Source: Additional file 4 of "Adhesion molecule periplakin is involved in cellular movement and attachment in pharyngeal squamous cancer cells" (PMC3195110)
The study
The authors use siRNA against periplakin (PPL), a plakin-family protein that links the cytoskeleton to cell junctions, in the human pharyngeal squamous carcinoma cell line D562, and examine how the cells then behave in culture.

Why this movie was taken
It is one of a pair of live recordings of sparsely seeded D562 cells. This file shows cells transfected with PPL siRNA; the companion file (Additional file 3) shows cells transfected with control siRNA. The caption covers both files, and the assignment here follows the file number, as no label is printed in the frames. Cells were transfected, seeded on glass-bottomed dishes after 24 h, incubated for another 24 h, then filmed at 37°C and 5% CO2 on a confocal laser scanning microscope. Single greyscale panel; no fluorescent marker is described. One frame every 5 min for 24 h (290 frames). No clock or scale bar is visible in the frames.

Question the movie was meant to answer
How do individual PPL siRNA-treated cells behave on the dish over 24 h, for comparison with control cells?

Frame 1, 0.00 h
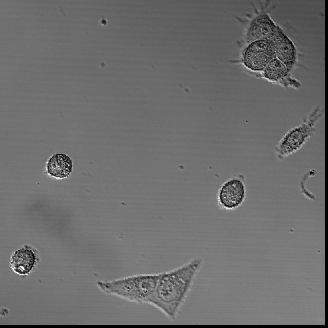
These are human pharyngeal squamous carcinoma cells (D562), epithelial cells that crawl by pushing out actin-rich edges, gripping the glass through integrin adhesions, and pulling the rear forward with actomyosin. Where they meet, cadherin junctions and desmosomes can hold them together. In other work, periplakin has been shown to bind keratin and vimentin filaments and to link them to the cell cortex and desmosomes, so its loss could alter cell stiffness, adhesion or traction. Sparse seeding lets the movie test how single cells and small groups attach, spread, move and stay together about 48 h after transfection. Contrast comes from refraction alone, so knockdown in any given cell cannot be seen.

At the start, the cells occupy several adhesion states. Two cells are flattened and joined along a shared border, their pointed corners probably marking anchorage sites. A tight group of about four is thicker and bristles with fine spikes, either filopodia or retraction fibres left as its edges withdrew. A lone spindle-shaped cell has a long process at one end, perhaps a trailing tail. Three isolated cells are round and refractile, hence poorly spread; one contains a bright vacuole-like inclusion. They could be weakly attached, entering mitosis or dying, which one frame cannot distinguish.

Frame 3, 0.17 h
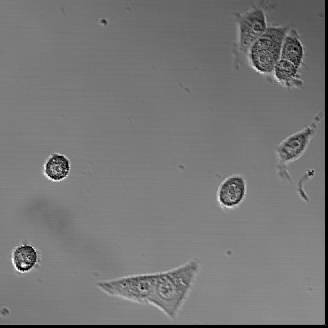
The clustered cells are remodelling their contacts within minutes, so this group is held together dynamically. The uppermost cell spreads outward along its free side, and a bright cleft sharpens between the central cell and its neighbour, while the smallest cell stays pressed against that neighbour. Actomyosin tension pulling the cells in different directions could produce this; the cells still touch, so it shows loosening or reshaping of a border, not separation. A slight focus change might sharpen the cleft but would not explain the shifted cell outlines.

The spindle cell is polarising: it pushes out a thin protrusion at the end opposite its long process, which thins into a beaded strand. This supports the earlier reading of that process as a trailing tail, although the body has barely advanced. The round cell with the inclusion loses most of its fringe of projections and stays unspread. The flattened pair holds its corners, consistent with firm anchorage. Without the control, none of this can be assigned to periplakin loss.

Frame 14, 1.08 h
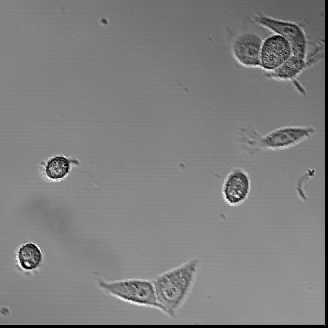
The cluster rearranges without dispersing: its cells exchange positions while keeping contact. The uppermost cell slides round the central cell's free side within about 20 minutes, flattens on the glass, then pulls its margin back into a smooth disc, probably as adhesions release and actomyosin contracts. The central cell rounds up and its nuclear outline becomes hard to see; this could be mitotic entry, or simply loss of grip and a focus difference. Its neighbours stretch around it in a crescent.

The spindle cell abandons its first front. It withdraws the trailing strand, then turns and sends a new, branched protrusion from its lower end, so polarity is changeable and it has travelled little. In the flattened pair, the shared border sharpens and notches while the outer corners hold, suggesting tension across a surviving contact. The isolated round cells extend small processes, some soon withdrawn, so they are active but not spreading.

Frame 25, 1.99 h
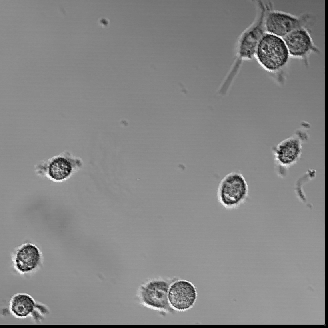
One flattened cell of the pair probably enters mitosis: it releases its corners and becomes an almost perfect sphere within about ten minutes, then stays round and uniformly grainy, with no visible nucleus. Cortical actomyosin tension and osmotic swelling typically drive such rounding. Its neighbour keeps contact, and only near the end does its long anchored tail thin and retract. The border sharpening noted earlier may therefore have been early rounding.

The cluster turns as a unit: three outer cells move clockwise by about a third of a turn around the central cell, so their contacts are mobile but persistent. The cell that was lowest now sends out a long process. The central cell is still in interphase: two dark, ringed nuclear bodies become clear again from about 1.6 h, so its earlier rounding was weak spreading or a focus difference, not mitosis.

The spindle cell rounds, extends at both ends, rounds again, then sprouts anew, with little net travel; its adhesions or polarity seem unstable. A newcomer crawls in behind a forked protrusion.

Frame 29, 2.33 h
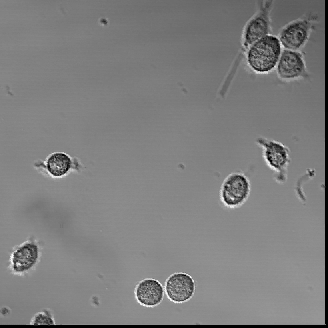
The second cell of the flattened pair now rounds up as well: within about ten minutes it releases its remaining footholds, becomes a sphere and loses its visible nucleus, while its partner stays round without dividing. The two now touch only at a narrow point. Near-synchronous mitotic entry, as sister cells often show, is the likeliest reading, but two cells losing adhesion would look similar until one divides.

The cluster's central cell also loses its nuclear bodies by about 2.2 h and turns evenly granular, so it has probably just entered mitosis. The ring keeps turning clockwise around it. The right-hand cells slide down and lose contact with the left-hand cell, so the ring opens while each stays against the centre. The left cell's long process keeps its tip in place as the body draws away, so it now acts as an anchored tether more than an advancing front.

The isolated cell nearest the cluster briefly pulls in three directions, then drops one process and shifts about half its length, so resolving competing fronts permits a short step. The newcomer crawls onward and is leaving the field.

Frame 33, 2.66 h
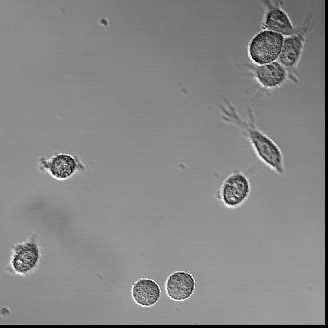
The cluster's anchored cell releases its foothold. Its long process, still fixed to the glass at first, disappears within about five minutes, and the body then moves round the upper side of the central cell to meet the right-hand cell, closing the gap noted earlier. This fits a tether under tension whose adhesion gave way. The other outer cells also continue clockwise; the lowest tucks under the central cell and rounds up, leaving fine spikes that are probably retraction fibres. The central cell still shows no nucleus and its outline becomes more nearly circular, as expected of a cell that entered mitosis only about half an hour earlier; it has not divided.

The isolated cell nearest the cluster commits to one axis. It spreads a thin sheet that resolves into branching fingers, while its body flattens into a spindle and its nucleus becomes visible. Actin-driven extension with new adhesion probably stretches it, although the body advances little.

The rounded pair lose their last visible contact and drift slightly apart, neither having divided, so rounding has outlasted their attachment.

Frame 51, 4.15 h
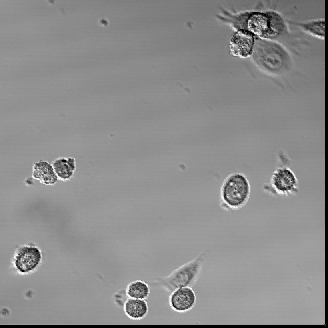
Four cells complete division, which settles the mitosis question left open earlier: the spheres were mitotic, not simply detached. The rounded pair divide within about half an hour of each other, at 3.2 and 3.6 h, supporting near-synchronous cycling. The cluster's central cell splits at about 3.9 h, roughly 1.7 h after its nucleus disappeared. Almost simultaneously, the isolated cell on the far side, which had drawn in its processes and rounded for about an hour, elongates and splits. All four sister pairs stay in contact. Several daughters bleb, probably as cortical contractility pushes membrane outward around cytokinesis. One daughter has already flattened and sent out pointed processes while its sister stays round, so re-adhesion timing differs even between sisters.

The cluster keeps rotating clockwise with the dividing sphere attached, and one new daughter now overlies a spread neighbour. From about 3 h a spindle-shaped newcomer also approaches the cluster behind a long, thin process.

The spindle cell did not commit to its axis as I suggested: it collapses its branched front, rounds, then re-extends in new directions and shifts about a body length away from the cluster before rounding again.

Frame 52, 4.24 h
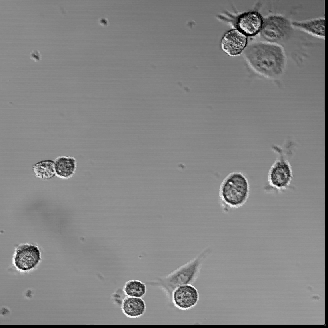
The newly divided cluster daughters calm their cortex within five minutes. Their blebbed outlines become smooth, nearly round profiles, probably because an actin cortex reassembles under the blebs and contractility settles after cytokinesis. The more ragged daughter of the far pair also smooths. Blebbing that subsides this quickly fits exit from mitosis better than apoptosis, and the sisters remain in contact.

The cluster daughter that overlay a spread neighbour no longer covers its nucleus: the two cells have slid apart sideways, still touching. Fine fibres persist on the side the neighbour vacated, consistent with an edge withdrawn from old adhesions. The lower spread cell also draws in its outer margin, leaving faint strands, and flattens its border with that neighbour.

The former spindle cell breaks symmetry again: its round body becomes a teardrop and shifts slightly toward a new stalk with a branched tip. Whether this front holds is unclear, given its earlier reversals. The other daughters have barely begun respreading.

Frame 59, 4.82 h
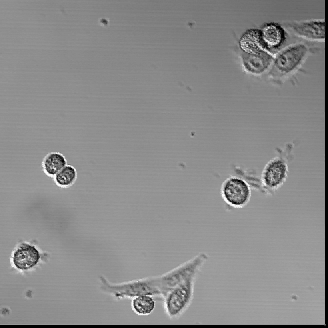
The newly divided cells at the far side of the dish from the rotating cluster are respreading as mitotic rounding reverses. The two sister pairs born from the original flattened couple rejoin: one daughter flattens into a tapered cell with a visible nucleus, and soon after, a daughter of the other pair collapses from a sphere into a long, thin cell that meets its already spread neighbour. Integrin adhesion and actin-driven spreading probably do this. The last sister stays round beneath the long one, so the loss of contact at mitosis was temporary. The isolated sister pair only swivels and remains unspread.

The cluster keeps turning clockwise. Its lowest spread cell draws out a tail, drops it within about five minutes and compacts; its neighbour moves round beside it, rounds briefly, then elongates again. One new daughter again overlies a spread cell.

The former spindle cell fails to hold its front, rounding and then resprouting. Fine strands now lie between it and the round cell beside it; whose they are is unclear.

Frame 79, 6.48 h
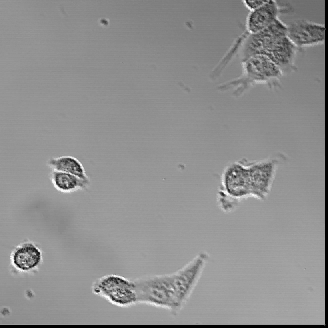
Isolated cells are joining their neighbours as the daughters readhere. The former spindle cell and the round cell beside it meet within about 15 minutes. The round neighbour then probably spreads first, baring its nucleus and extending a long, straight process that later withdraws, while the spindle cell stays round against it. Later both lie flat along a broad border. Contact may help stabilise spreading that the spindle cell could not sustain alone, although the neighbour's spreading may simply be adhesion maturing.

The far sister pair stays spherical for over an hour, then widens its contact and grows pointed ends, as junction growth and renewed attachment would produce. Among the original couple's daughters, the long cell thins at its neck, rounds against its unspread sister, then broadly abuts the spread sheet again.

In the cluster, the two new daughters flatten into one granular mass whose shared border fades from view, and the compact ring opens into a chain. The left cell moves up clockwise, leaving a straight process whose tip barely moves, so it is probably a trailing tether. Contacts loosen and re-form without visible dispersal, but the role of periplakin cannot be judged without the control.

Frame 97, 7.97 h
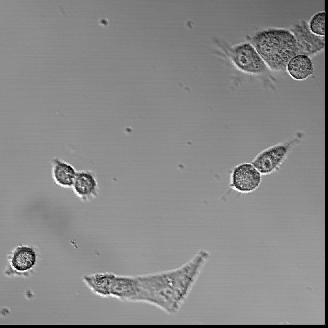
The cluster has reversed its rotation. Its outer cells now move counterclockwise around a large central mass, which is probably the two daughters born there, pressed together with their border hidden. This turning therefore has no fixed handedness and probably follows whichever outer cell pulls hardest. The lowest cell swings toward the far side behind a new protrusion, leaving one straight fibre anchored behind it. It thins to a spindle held by a narrow contact, then becomes a sphere back against the central mass within about 15 minutes. Mitotic rounding or lost anchorage with elastic recoil could explain that. Another cell at the cluster's far upper edge is also round. The formerly upper cell swings down the opposite side.

The newly joined pair aligns into one spindle before one partner rounds abruptly. Its even graininess, hidden nucleus and retraction fibres suggest mitotic entry, though it has not divided. Its partner stays spread, so contact survives but narrows.

The far sisters' widened border proved temporary: they round, swivel and touch narrowly, with only small points regrowing. Among the original couple's daughters, by contrast, the rounded end flattens into the neighbouring sheet, consistent with strengthening adhesion.

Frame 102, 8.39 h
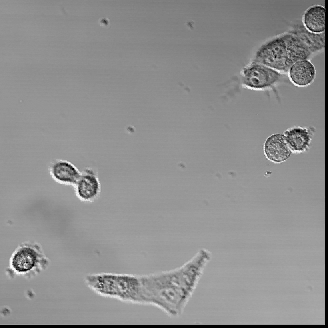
The rounded partner of the joined pair loses its grip on the glass but not on its neighbour. It sheds its retraction fibres within about five minutes, then is carried about one and a half cell diameters toward the neighbour's anchored tip as that cell shortens from a spindle into a spiky ball. Actomyosin contraction probably hauls the loose sphere along, so their contact bears load even though substrate adhesion is weak. In other cells, mitosis weakens integrin adhesion to matrix while strengthening adhesion to neighbours (PMC10104879). The sphere still hides its nucleus and has not divided, so mitosis remains likely but unproven.

In the cluster, the left cell continues counterclockwise beneath the central mass. Its trailing fibres stretch taut, then collapse over about ten minutes, which fits tethers releasing under tension. The central mass narrows along the axis of the group and a faint internal border begins to show, supporting two daughters rather than one large cell. Both attached spheres stay undivided.

The original couple's daughters flatten further, baring nuclei at the previously rounded end. The far sisters lose their spikes and keep only a narrow neck of contact, so they are still not spreading.

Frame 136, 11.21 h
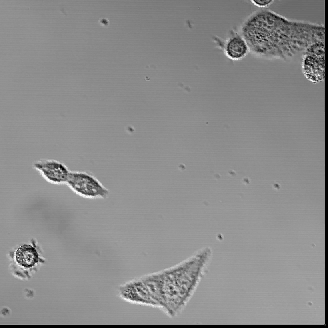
The joined pair's sphere was mitotic: within about half an hour it resolves into two blebbing lobes beside its old partner. The trio then shifts toward the cluster and meets its lower side by about 10.2 h, so the group grows by contact as well as by division. The cluster's two attached spheres divide too. The lower one is replaced by two smaller round cells by 8.8 h; the upper elongates at 9.7 h and pinches into two round daughters by 9.9 h. Its rounding, like the joined cell's, was therefore mitotic.

The cluster's leftmost cell stretches to a spindle, rounds, then travels clockwise over the top, so the counterclockwise turning did not last. The central cells spread into a broad, thin sheet, while a small cell moves round it clockwise from below, drops its long retraction fibres and rounds up.

The far sisters, stalled for hours, finally taper at opposite ends while keeping a narrow neck, as substrate grip improves more than their junction widens. The original couple's sheet holds its long tip until 10.9 h, then retracts it within about 20 minutes without breaking apart, probably as adhesion yields to shared contractile tension.

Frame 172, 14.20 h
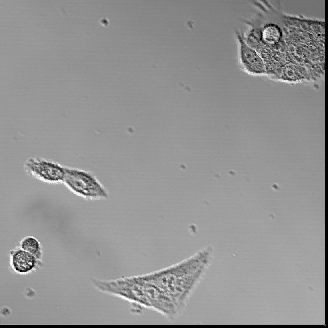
The cluster is consolidating into a more cohesive epithelial sheet. Its small left-hand cell flattens against the sheet by 11.7 h, moves counterclockwise to the lower edge by 12.7 h, then merges with that margin, leaving retraction fibres. By 14.2 h the lower margin is smooth, several nuclei are visible and a thin border separates one spread edge cell from its neighbours, as spreading and maturing junctions could produce. A spread cell on the upper side rounds and loses its visible nucleus by 12.3 h, constricts at its middle at 13.1 h and is two cells by 13.2 h, so mitosis proceeds without leaving the sheet. The refractile sphere that remains is probably one of these daughters, slow to readhere, though a dying cell is possible.

The solitary cell near the far sisters sheds its fringe, becomes a smooth sphere by 12.2 h and divides between 13.2 and 13.5 h; its daughters remain attached and unspread. The far sisters elongate and broaden their neck.

The original couple's sheet draws out its blunt end again while the opposite tip stays anchored, so the earlier retraction was temporary.

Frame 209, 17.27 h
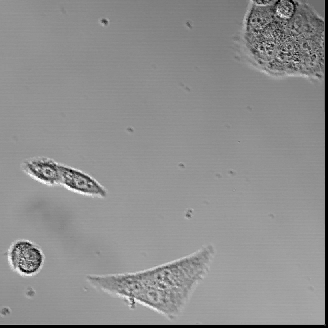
The newest sister pair now adheres more strongly to itself than to the glass. Its two daughters compact from spheres touching narrowly into halves sharing a broad, flat border by 14.7 h, as cadherin adhesion with lowered cortical tension at the contact could produce. They still swivel: the smaller daughter moves counterclockwise round its sister, its contact narrowing and widening again, until the pair fits one nearly circular outline. A faint internal border remains, so fusion is unlikely, though partial overlap is possible.

The far sisters fill in their waist while their outer ends hold, so junction growth finally catches up with attachment. The original couple's sheet barely moves; its concave edges between three anchored corners suggest balanced tension.

In the cluster, the left edge cell moves up clockwise as its distinct border fades, and a broad lamella advances, then partly withdraws, leaving retraction fibres. The refractile sphere rides the sheet for three hours without spreading, making a merely slow daughter less likely, but death remains unproven.

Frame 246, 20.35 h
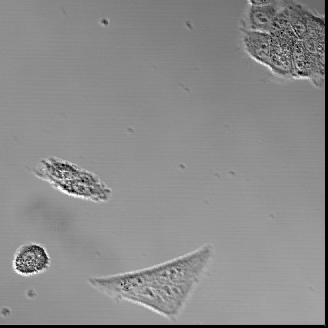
The cluster's edge cells now pull against one another while the sheet holds. The left margin draws in and is smooth by 19.35 h; within the next half hour it becomes spiky and a cleft opens between two edge cells, which stay joined deeper inside. Internal borders also stand out, probably as contractile tension pulls cells apart locally or raises them at their junctions, though focus may contribute. The refractile sphere leaves view at the upper edge, so its fate stays unresolved.

The youngest sisters still swivel, alternating between notched and compact outlines. They put out brief projections at 19.85 h, then form one smooth oval whose internal border is lost, so overlap is likelier than before; fusion remains unproven. The far sisters ruffle along their flanks, then shorten and lose their waist by 20.35 h, probably by sliding alongside or over each other.

The original couple's sheet keeps its three anchors. Material stuck to its lower edge moves inward and breaks into granules, consistent with retrograde actin flow carrying it over the surface, or with engulfment.

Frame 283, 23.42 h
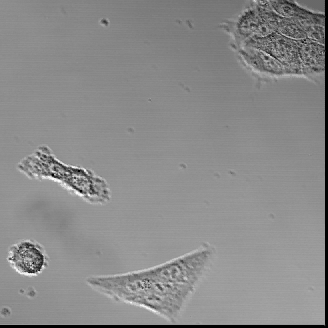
A cell within the cluster's sheet almost certainly divides without leaving it. By about 21.4 h it swells into a smooth dome at the upper margin and its nucleus disappears; at 22.5 h it is a refractile sphere, then it elongates and blebs at 22.6–22.7 h. A smaller bright round cell remains briefly and flattens by 23.1 h. Neighbours hold their places throughout.

The sheet also repairs its own gaps: the cleft between the two left-hand edge cells closes by 20.6 h, a notch reopens there by 20.8 h and persists for about an hour, and the margin is sealed again by about 22.2–22.3 h. Junctions probably yield locally under tension, then re-zip. The margin then spreads and withdraws, while a lower edge cell lies stretched along the border.

The far sisters separate their overlapping bodies again, with two nuclei visible by 20.84 h. Their outer cell tapers, recoils by 22.42 h, then re-extends into a splayed front, stretching the pair around a narrow waist, though the pair hardly travels.

The youngest sisters' internal border returns at 20.84 and 22.42 h, so fusion now looks unlikely. In the original couple's sheet, the anchors hold while granules creep toward the nuclei, favouring engulfment and inward transport, though slow surface flow remains possible.

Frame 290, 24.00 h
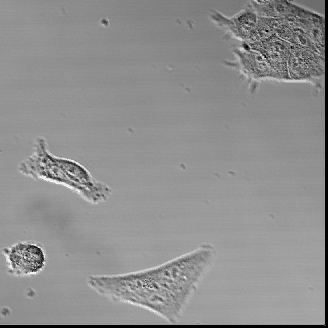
The cluster's edge cells pull apart again while the sheet holds. Between the two left-hand cells the margin draws in, and by 23.83 h a cleft has reopened where the edge had been resealed, so this junction is a recurrent weak point. The upper cell sends out a longer process and the lower margin straightens between spiky footholds, as edge traction and contractile tension would produce.

The far sisters keep both ends gripping the glass while their cell bodies draw together: two nuclei come to lie side by side, filling and bulging the former waist. Their outer end forks, its upper prong lengthening from about 23.5 h as the inner end narrows. Actomyosin contraction between competing footholds probably explains why they reshape without travelling.

The youngest sisters shift their short projections from side to side but remain unspread; the original couple's anchors hold. The recording thus ends with cohesive groups and little net migration by the isolated pairs, but only the control can show whether periplakin loss causes this.

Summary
D562 cells balance actin-driven spreading, actomyosin contraction and adhesion to glass against adhesion to neighbours. At 0 h, one flattened pair and a cluster gripped the glass, while isolated cells were mostly round. The pair let go and rounded by 2.33 h. By 4.15 h both had divided, as had an isolated cell and a cluster cell, so this rounding was mitotic. Rounding, and any daughters slow to respread, temporarily weakened attachment. The pair's daughters rejoined from 4.82 h and had rebuilt one anchored sheet by 14.20 h. The cluster rotated as its cells kept contact, changing direction several times. Two lone cells met at about 5.1 h; one divided at 8.9 h, and the resulting trio merged with the cluster by about 10.2 h. The cluster flattened into a sheet whose edge opened, resealed and reopened until 24 h, while cells went on dividing within it (13.1 and, almost certainly, 22.6 h). Two isolated sister pairs stayed in place: one stretched between footholds, while the other, born at 13.2–13.5 h, remained unspread.

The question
The movie partly answers it. Isolated cells survive, extend processes and divide, but most spread poorly and travel little. The former spindle cell kept reversing its front (0–4.82 h), flattening only for minutes at a time until it met a partner. The most isolated cell ended, as a sister pair, within a fraction of a cell diameter of its start; its daughters were still unspread at 24.00 h. Adhesion is not lost generally, because joined cells form broad, anchored sheets (14.20 and 24.00 h). In the companion file taken as the control, cells shift more: about half of the outlined cell area still overlaps after one hour, against about three-quarters here. This agrees with reduced movement after PPL siRNA but does not prove it: each file is one field, the companion is more crowded with many incoming cells, at least one of its isolated cells also stays put for hours, and knockdown is not visible per cell.

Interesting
1. The original pair's daughters rebuild a triangle with nearly the same three corners (0.00, 14.20 and 24.00 h), despite complete rounding at 2.33 h. One corner is even lost again near 11 h and then re-extended toward its old place. In other cells, retraction fibres left during mitosis guide daughters back into their mother's footprint (PMC7614879); deposited matrix is another possibility, and would better explain the second return. The recurrence is clear, the cause uncertain. Paxillin and laminin-332 imaging, or erasing one foothold during mitosis, would test it.

2. Cluster rotation changes direction repeatedly: mainly clockwise from about 1 to 6.5 h, counterclockwise by 7.97 h, then clockwise again for an outer cell by 10 h. The strongest puller may set direction, rather than fixed chirality. I am confident of the reversals, less of their cause. Tracking many clusters with traction microscopy, or locally inhibiting Rac in a leading cell, would test this.

3. Lasting spreading seems to accompany contact with neighbours: lone cells are mostly round or flatten only briefly, whereas joined cells form sheets. The far sisters spread slowly with only each other, and the youngest sisters not at all, so contact alone is not enough. Contact might stabilise adhesion, or better-attached cells might simply join more readily. This is suggestive, from few cells. Blocking E-cadherin, or placing single cells and pairs on matched micropatterns, could separate these explanations.

